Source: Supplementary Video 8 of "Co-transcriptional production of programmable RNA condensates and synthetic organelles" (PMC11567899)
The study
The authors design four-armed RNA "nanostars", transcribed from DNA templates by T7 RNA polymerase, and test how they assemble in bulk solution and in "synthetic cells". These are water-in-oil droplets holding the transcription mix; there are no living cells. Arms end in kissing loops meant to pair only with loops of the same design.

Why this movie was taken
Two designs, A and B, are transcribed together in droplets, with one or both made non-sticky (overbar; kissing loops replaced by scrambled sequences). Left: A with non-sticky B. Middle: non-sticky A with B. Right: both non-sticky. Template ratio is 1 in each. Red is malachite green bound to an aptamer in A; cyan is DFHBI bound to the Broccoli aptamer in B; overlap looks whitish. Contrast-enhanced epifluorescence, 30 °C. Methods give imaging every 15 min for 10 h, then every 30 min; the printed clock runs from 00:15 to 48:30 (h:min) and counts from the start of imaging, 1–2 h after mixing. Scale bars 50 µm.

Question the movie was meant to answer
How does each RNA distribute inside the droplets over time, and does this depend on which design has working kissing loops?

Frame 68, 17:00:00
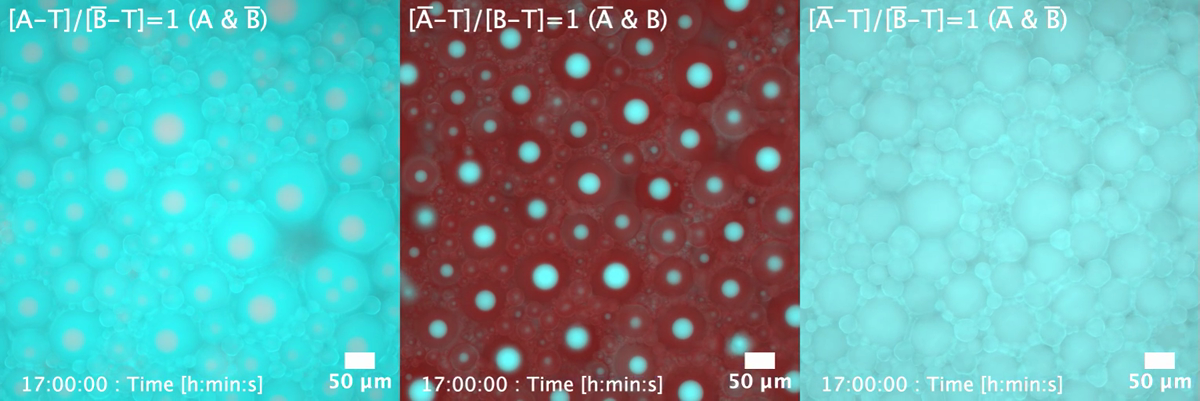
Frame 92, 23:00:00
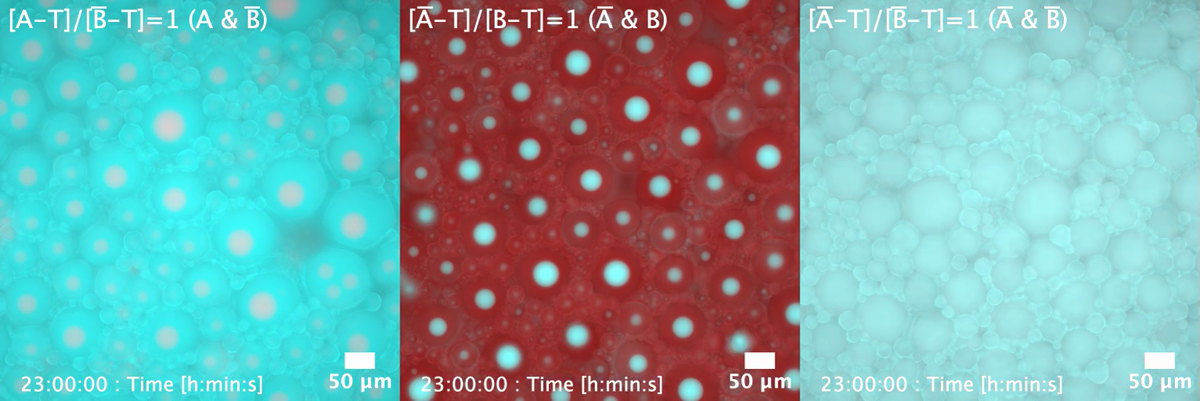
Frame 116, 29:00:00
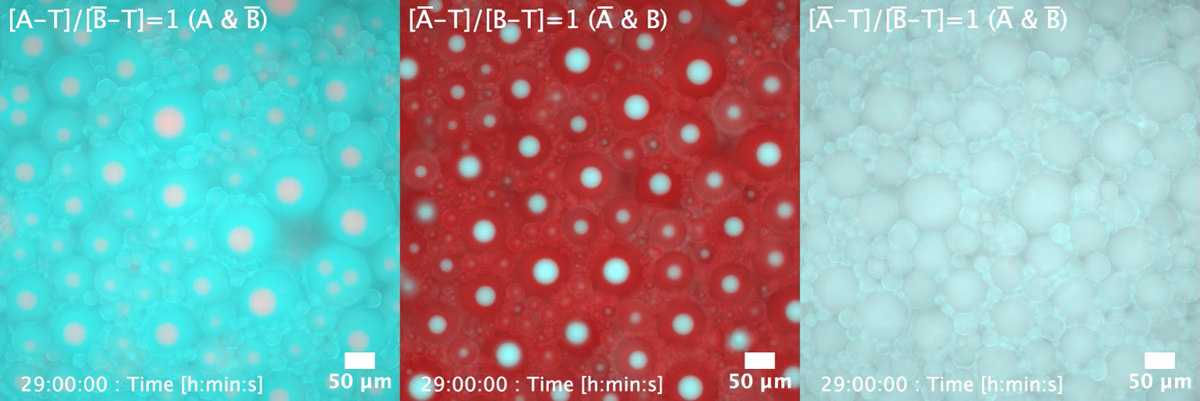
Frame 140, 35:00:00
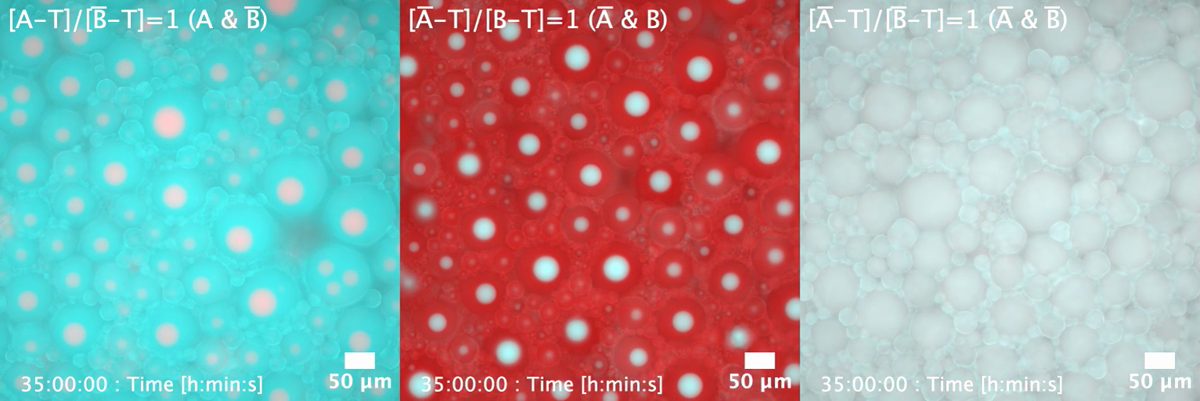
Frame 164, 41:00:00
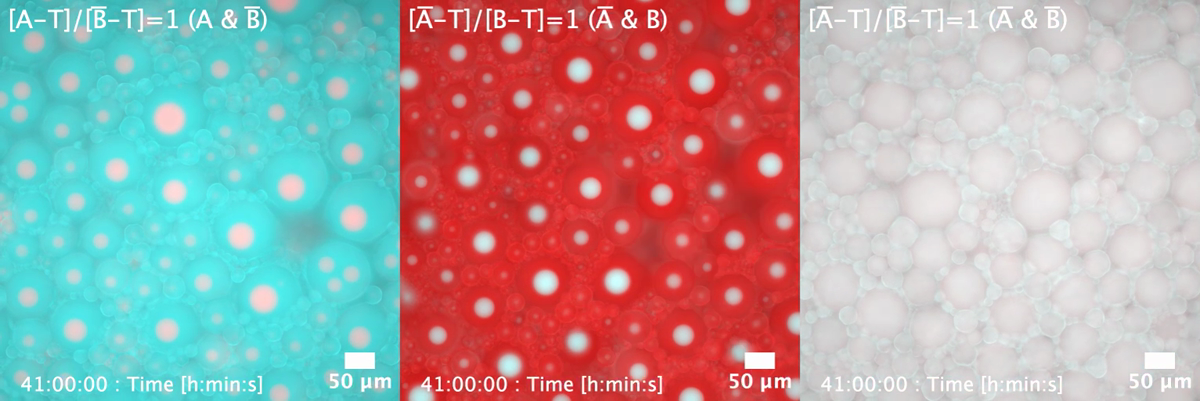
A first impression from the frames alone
Malachite green rises for more than a day in every mixture without condensate growth, while DFHBI slowly falls. Seen: after condensates stop enlarging at about 6–9 h, malachite green keeps rising to about 48 h in all three mixtures. The rise is by similar proportions inside A condensates and in the solution beside them. DFHBI drifts down by under 10% where B is dissolved. Established: at two-phase coexistence, newly made sticky RNA should mostly enlarge the condensate rather than raise both phases together. Inference: signal per RNA is changing, not mainly RNA amount. Slow folding or dye binding is possible. A single slow acidification is another candidate: malachite green has a colourless carbinol form that shifts back toward the coloured cation as pH falls, and DFHBI–Broccoli depends on the deprotonated dye. That would give opposite drifts in the two reporters. Dye exchange with the oil phase is also possible. Late frames approach the top of the display range.

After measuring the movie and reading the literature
Malachite green brightens slowly as oil releases dye
In oil-surrounded droplets the red dye signal keeps climbing for about two days after the RNA blobs stop growing, which the authors already plotted and attribute to dye that first hid in the oil and slowly came back.

The droplets hold a transcription mix making two RNAs, each lit by its own dye. The first reader noticed malachite green (MG) brightening long after the condensates stop growing, while DFHBI drifts down.

What goes against this, first: the unscaled stills of this experiment agree in two of three mixtures, but in A with non-sticky B the 48 h still is dimmer in both channels than the 12 h still (Fig. S38a). The movie's left panel shows no such drop; the reason is unknown.

In the movie itself the claim holds in 3 of 3 panels. Condensate area is flat within about 7% from about 8 h, while MG at 47 h is 2.1 to 2.5 times its 11 h value. DFHBI falls 7-9% where B is dissolved and 11% in B condensates. Clipping matters only near the end. That condensate and surroundings rise together is weak, because out-of-focus light contaminates the outside reading.

Across movies the rise appears in 10 of 11 MG-bearing droplet panels; V6 sticky A dips and recovers. It is absent in 5 of 6 bulk panels; bulk C rises. The rise thus follows the emulsion more than the kissing loops. Each panel is a single field.

The best explanation, about 80%, is that hydrophobic MG first dissolves in the oil and slowly returns to bind RNA already made. The authors say so in the text and in Fig. S31, where construct C, bearing both aptamers, shows early DFHBI and late MG. Fig. S40 plots mixtures including these three. Dye in oil was never measured, so the cause is untested here. Surfactant-mediated dye transfer in fluorinated oil is described elsewhere.

A second, smaller process is plausible: bulk plate-reader MG also creeps to 48 h, which the authors assign to affinity or photophysics. This conflicts with the late fall in bulk microscopy; bleaching or the mineral-oil caps could explain that, by inference. My droplet-size test gave no support to oil exchange but was too weak to count against it.

Acidification as the main driver is unlikely: non-sticky A in the same bulk mix shows no late rise in 3 of 3 panels, and plate-reader DFHBI in B droplets is roughly flat. pH and late RNA amounts were not measured.

Verdict: the observation is real in the movie, with one conflicting still. The inference that signal per RNA changes is supported; the phenomenon and explanation are already in the paper. The leftovers (small DFHBI fall, bulk mismatch, dim S38a still) are minor.

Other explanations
1. Slow aptamer folding or dye binding in water: about 35% as a secondary contributor, 10% as main cause. For: late creep in bulk fluorimetry and bulk C. Against: much larger delay in droplets; non-sticky A falls late in bulk microscopy, x0.50-0.94.
2. One slow acidification raising MG and lowering DFHBI: 4% as main cause. For: opposite drifts. Against: same mix in bulk shows no late MG rise for non-sticky A (3 of 3 bulk panels); plate-reader DFHBI for B in droplets is roughly flat. pH not measured.
3. Continued A synthesis: 3%. Against: area plateau, DFHBI plateau, C's diverging channels. Gels exist only at 16-18 h.
4. Display scaling, lamp drift or plane choice: 3% for the overall rise. Against: stack-wide contrast, independent plate-reader curves, unscaled stills in 2 of 3 mixtures plus non-sticky A alone in Fig. S30a. For: Fig. S38a left column and V6 sticky A show that single-field MG brightness can be unreliable.
5. DFHBI fall by photobleaching or dye loss: about 60%, untested. Droplet B without A falls a similar amount (V6 B p97 228 at 3.25 h to 202 at 48.5 h), so it does not need A.

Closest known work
PMC11567899 (source, opened) is nearest: same system, rise, decoupling from size and oil explanation; it plots whole-well curves rather than condensate-by-solution intensities. PMC12865034 (opened, passages): states that hydrophobic fluorophores transfer between water-in-fluorinated-oil droplets, often by surfactant micelles, with hydrophobicity predicting transfer; no aptamer or MG. PMC6765989 (opened, one passage): vegetable-oil membranes carry MG from alkaline feed to acid; no droplets or RNA. PMC11289419 (opened, passages): related RNA-nanostar condensate paper; no malachite green passage came up. PMC6778136 (search abstract only): surfactant that limits inter-droplet transfer. Left as new: only per-phase intensities and minor mismatches, no new mechanism.

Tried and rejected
Droplet-size test: if exchange across the surface were limiting, small droplets should gain MG faster. They did not (x1.99 small, x2.03 large, 11 to about 37 h; Spearman 0.27, opposite sign; V6 non-sticky A 0.10, not significant). Detected circles were mostly small or spurious, neighbours blur together and there was no positive control, so it is uninformative, but it gives no support to the oil explanation.
Half-maximum radius fit: many missing values; dropped.
Duplicate frames: after 10 h, pairs; timing only.
Step or drop check: no late drop in any V8 panel; largest frame-to-frame rise about 3%.
Bulk as a no-oil control is imperfect: capillary ends were capped with mineral oil and repeated z-stacks may bleach MG; its late fall disagrees with bulk fluorimetry.

